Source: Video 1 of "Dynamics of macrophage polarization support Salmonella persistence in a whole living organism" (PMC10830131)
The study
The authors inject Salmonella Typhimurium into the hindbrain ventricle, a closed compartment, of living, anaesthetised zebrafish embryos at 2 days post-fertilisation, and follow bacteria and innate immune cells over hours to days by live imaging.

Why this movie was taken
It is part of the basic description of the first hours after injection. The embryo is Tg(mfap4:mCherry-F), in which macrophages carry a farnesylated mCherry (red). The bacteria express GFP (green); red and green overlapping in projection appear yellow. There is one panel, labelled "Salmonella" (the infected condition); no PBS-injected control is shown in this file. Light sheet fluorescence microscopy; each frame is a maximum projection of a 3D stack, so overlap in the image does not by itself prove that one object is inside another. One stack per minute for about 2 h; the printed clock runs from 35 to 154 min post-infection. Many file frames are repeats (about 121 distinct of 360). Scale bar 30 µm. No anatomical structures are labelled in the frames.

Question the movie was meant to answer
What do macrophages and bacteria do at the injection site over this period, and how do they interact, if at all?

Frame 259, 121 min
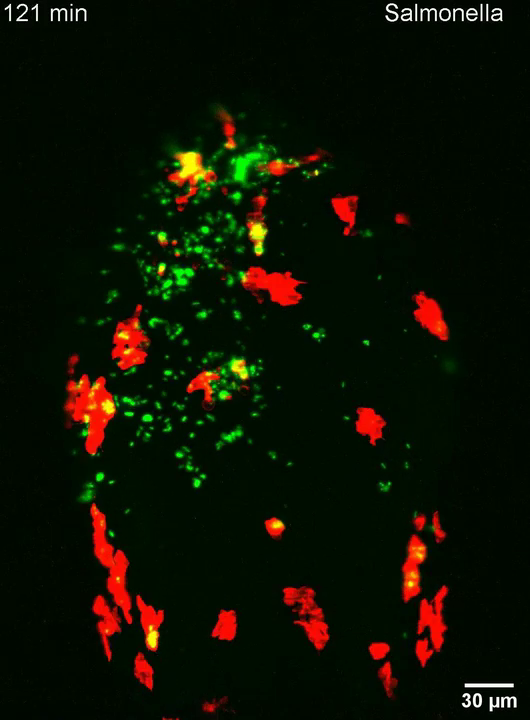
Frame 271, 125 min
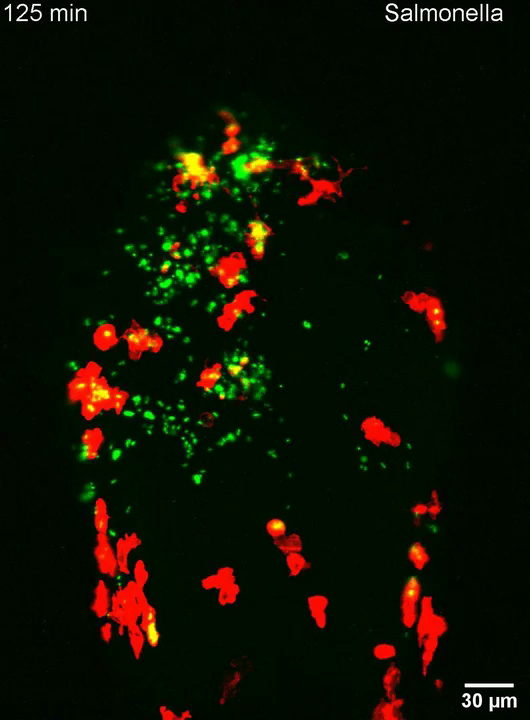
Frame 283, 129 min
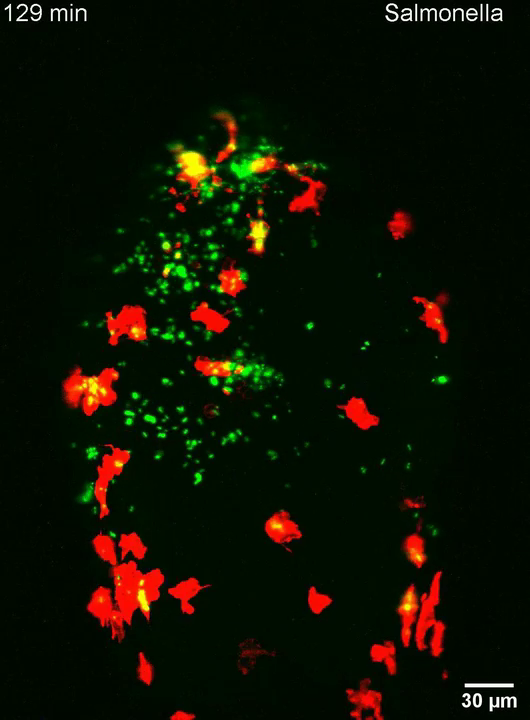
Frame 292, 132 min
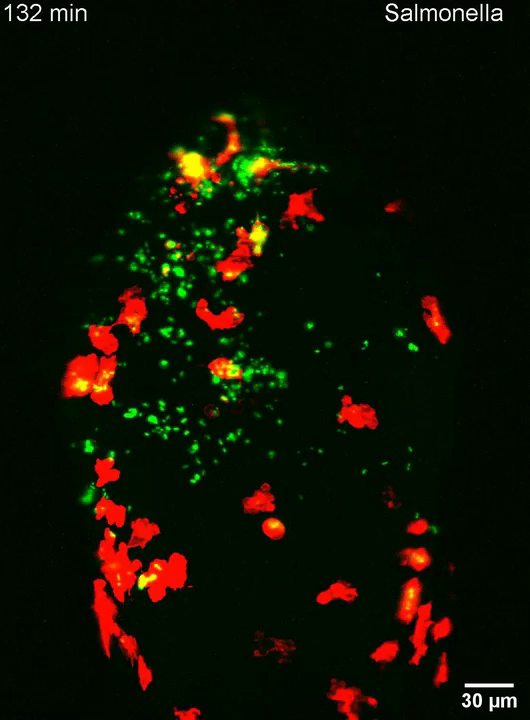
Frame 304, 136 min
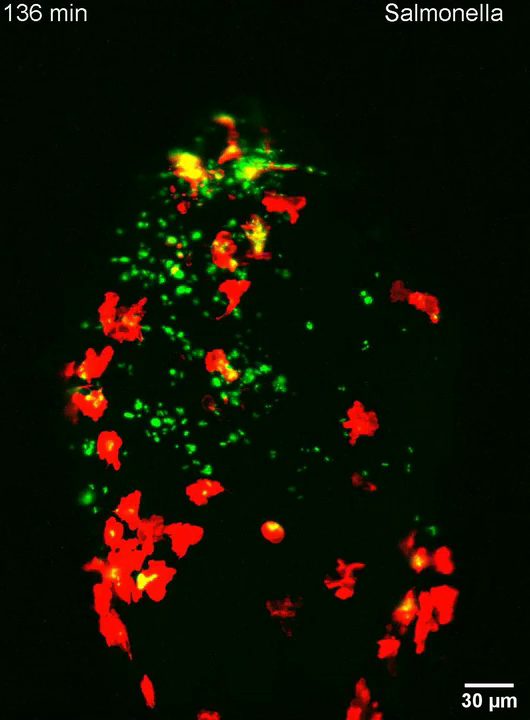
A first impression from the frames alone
Bacteria from the ruptured macrophage stay together as a loose cluster instead of dispersing. Frames: after 119-121 min the compact GFP mass becomes a loose cloud a few tens of micrometres across, mixed with mfap4 fragments. It is still at about the same place at 154 min, although a macrophage repeatedly works its edge. Established knowledge: lytic macrophage death can leave bacteria caught in the cell corpse. Inference: the corpse, released DNA or matrix may hold the bacteria. Bacterial stickiness, or adhesion to a ventricle surface, is an alternative because free bacteria elsewhere are also mostly still.

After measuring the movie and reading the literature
Bacteria spilled from burst macrophages stay put
In one fish, a Salmonella-packed macrophage burst and its bacteria spread a few tens of micrometres and stayed there for half an hour, but never-swallowed bacteria nearby moved just as little, so the movie does not show that the dead cell holds them.

What cannot be tested comes first: the file has no DNA stain, death dye or depth, so what holds the bacteria is unknown. It is one fish with one clean rupture.

The observation holds. A macrophage packed with Salmonella breaks into membrane rings and fragments at 119-120 min, and separate green bodies appear. Green area outside live macrophages rises from 90 to over 500 µm² within about five minutes, so most of the cloud was not visible outside the cell before; part of the rise is unpacking of a saturated mass. The cloud then stays: rms radius 12-14 µm after rupture and 10.6 µm at 154 min, and the ring 22-30 µm out never fills. A second rupture at 106-111 min also leaves pieces in place, but most of the green there was present before it.

The proposed cause is not supported. A holding corpse should make released bacteria stiller than never-engulfed ones. At rupture 1, 51 of 86 free-bacteria patches are stiller over one minute, including 9 of 9 dense ones; correlations at 1, 3 and 10 min are 0.51, 0.27 and 0.08 in the cloud against medians of 0.58, 0.39 and 0.15. Simulated clouds show that this measure detects steps of a micrometre per minute. A shed membrane ring also stays. The first reader's own refutation test is therefore met for this rupture.

Two results go the other way. The rupture-2 site is stiller than the median patch, with only 29 of 108 patches stiller, although 7 of 8 dense ones are. And simulated diffusion with the cloud's own shuffling predicts rms 14-16 µm after 30 min, while the cloud ends at 10.6 µm. That mildly suggests confinement, which a loose net could give; uptake by the macrophage at the edge, projection and blinking could give it too. Surface adhesion, clumping or a viscous medium would explain why everything here is slow, but none is shown.

The paper uses the movie for recruitment and uptake, and its text, searched for rupture terms, does not describe this. Figure 3C at 2:23 hpi shows the cloud without comment. The four other movies opened cannot test it.

The nearest paper opened reports that zebrafish neutrophils ejected Burkholderia that 'remained clustered' (PMC5501683). What is new is the macrophage, Salmonella and hindbrain setting, and a free-bacteria comparison that removes the need for a trap. At this site, staying together is not by itself evidence of retention.

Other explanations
1. Corpse, DNA or matrix holds them. For: red fragments remain in the cloud; less spread than its shuffling predicts; rupture 2 is stiller than the median patch. Against: rupture-1 cloud is not stiller than free bacteria, and its pattern is nearly lost by 10 min, so no rigid scaffold; no DNA label. About 0.18.
2. The units are phagosome- or membrane-bound clumps. For: some yellow, large bodies. Against: many are green only. May act with the best explanation; alone about 0.1.
3. Projection, drift, or bacteria already outside. Against for rupture 1: only 90 µm² before, mean drift under 0.5 µm. For rupture 2 largely true. For rupture 1 below 0.04.
4. Bacteria leave but are eaten at the edge by the visiting macrophage. Area falls about 20% after the peak; could trim the cloud, cannot make its stationary core.

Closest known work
PMC5501683 (opened in passages) is nearest: in zebrafish injected under the skin with Burkholderia, neutrophils ejected their contents and 'the released bacteria remained clustered'. Same: live fish, phagocyte rupture, spilled bacteria stay together. Differs: neutrophils, other bacteria, other site; no motion comparison in the passages read. Left as new: macrophage, Salmonella, hindbrain, and a comparison with free bacteria.
PMC8107695 (opened in passages): Salmonella immobilised in DNA traps of cultured macrophages, DNase tested, free bacteria swim. Here controls are also slow and DNA is unseen.
PMC10611922 (opened in passages): organelles kept in pyroptotic corpses in vitro; no bacteria followed.
PMC12830592 (opened in passages): Salmonella and death pathways in zebrafish; no released-bacteria imaging in the passages read.
PMC5319838 (abstract only): Mtb grows in dead macrophages that are taken up again; different organism.

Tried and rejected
Spot linking at 10 min: offset null links 65-78% in the cloud. Raw box correlation included live macrophages; replaced by masked patches. Retention of free-bacteria hot spots was mixed: some held, others vanished, with uptake not separable. Rupture 2 as a clean replicate: rejected, too much green before. A check returned no output and was rerun as checks.

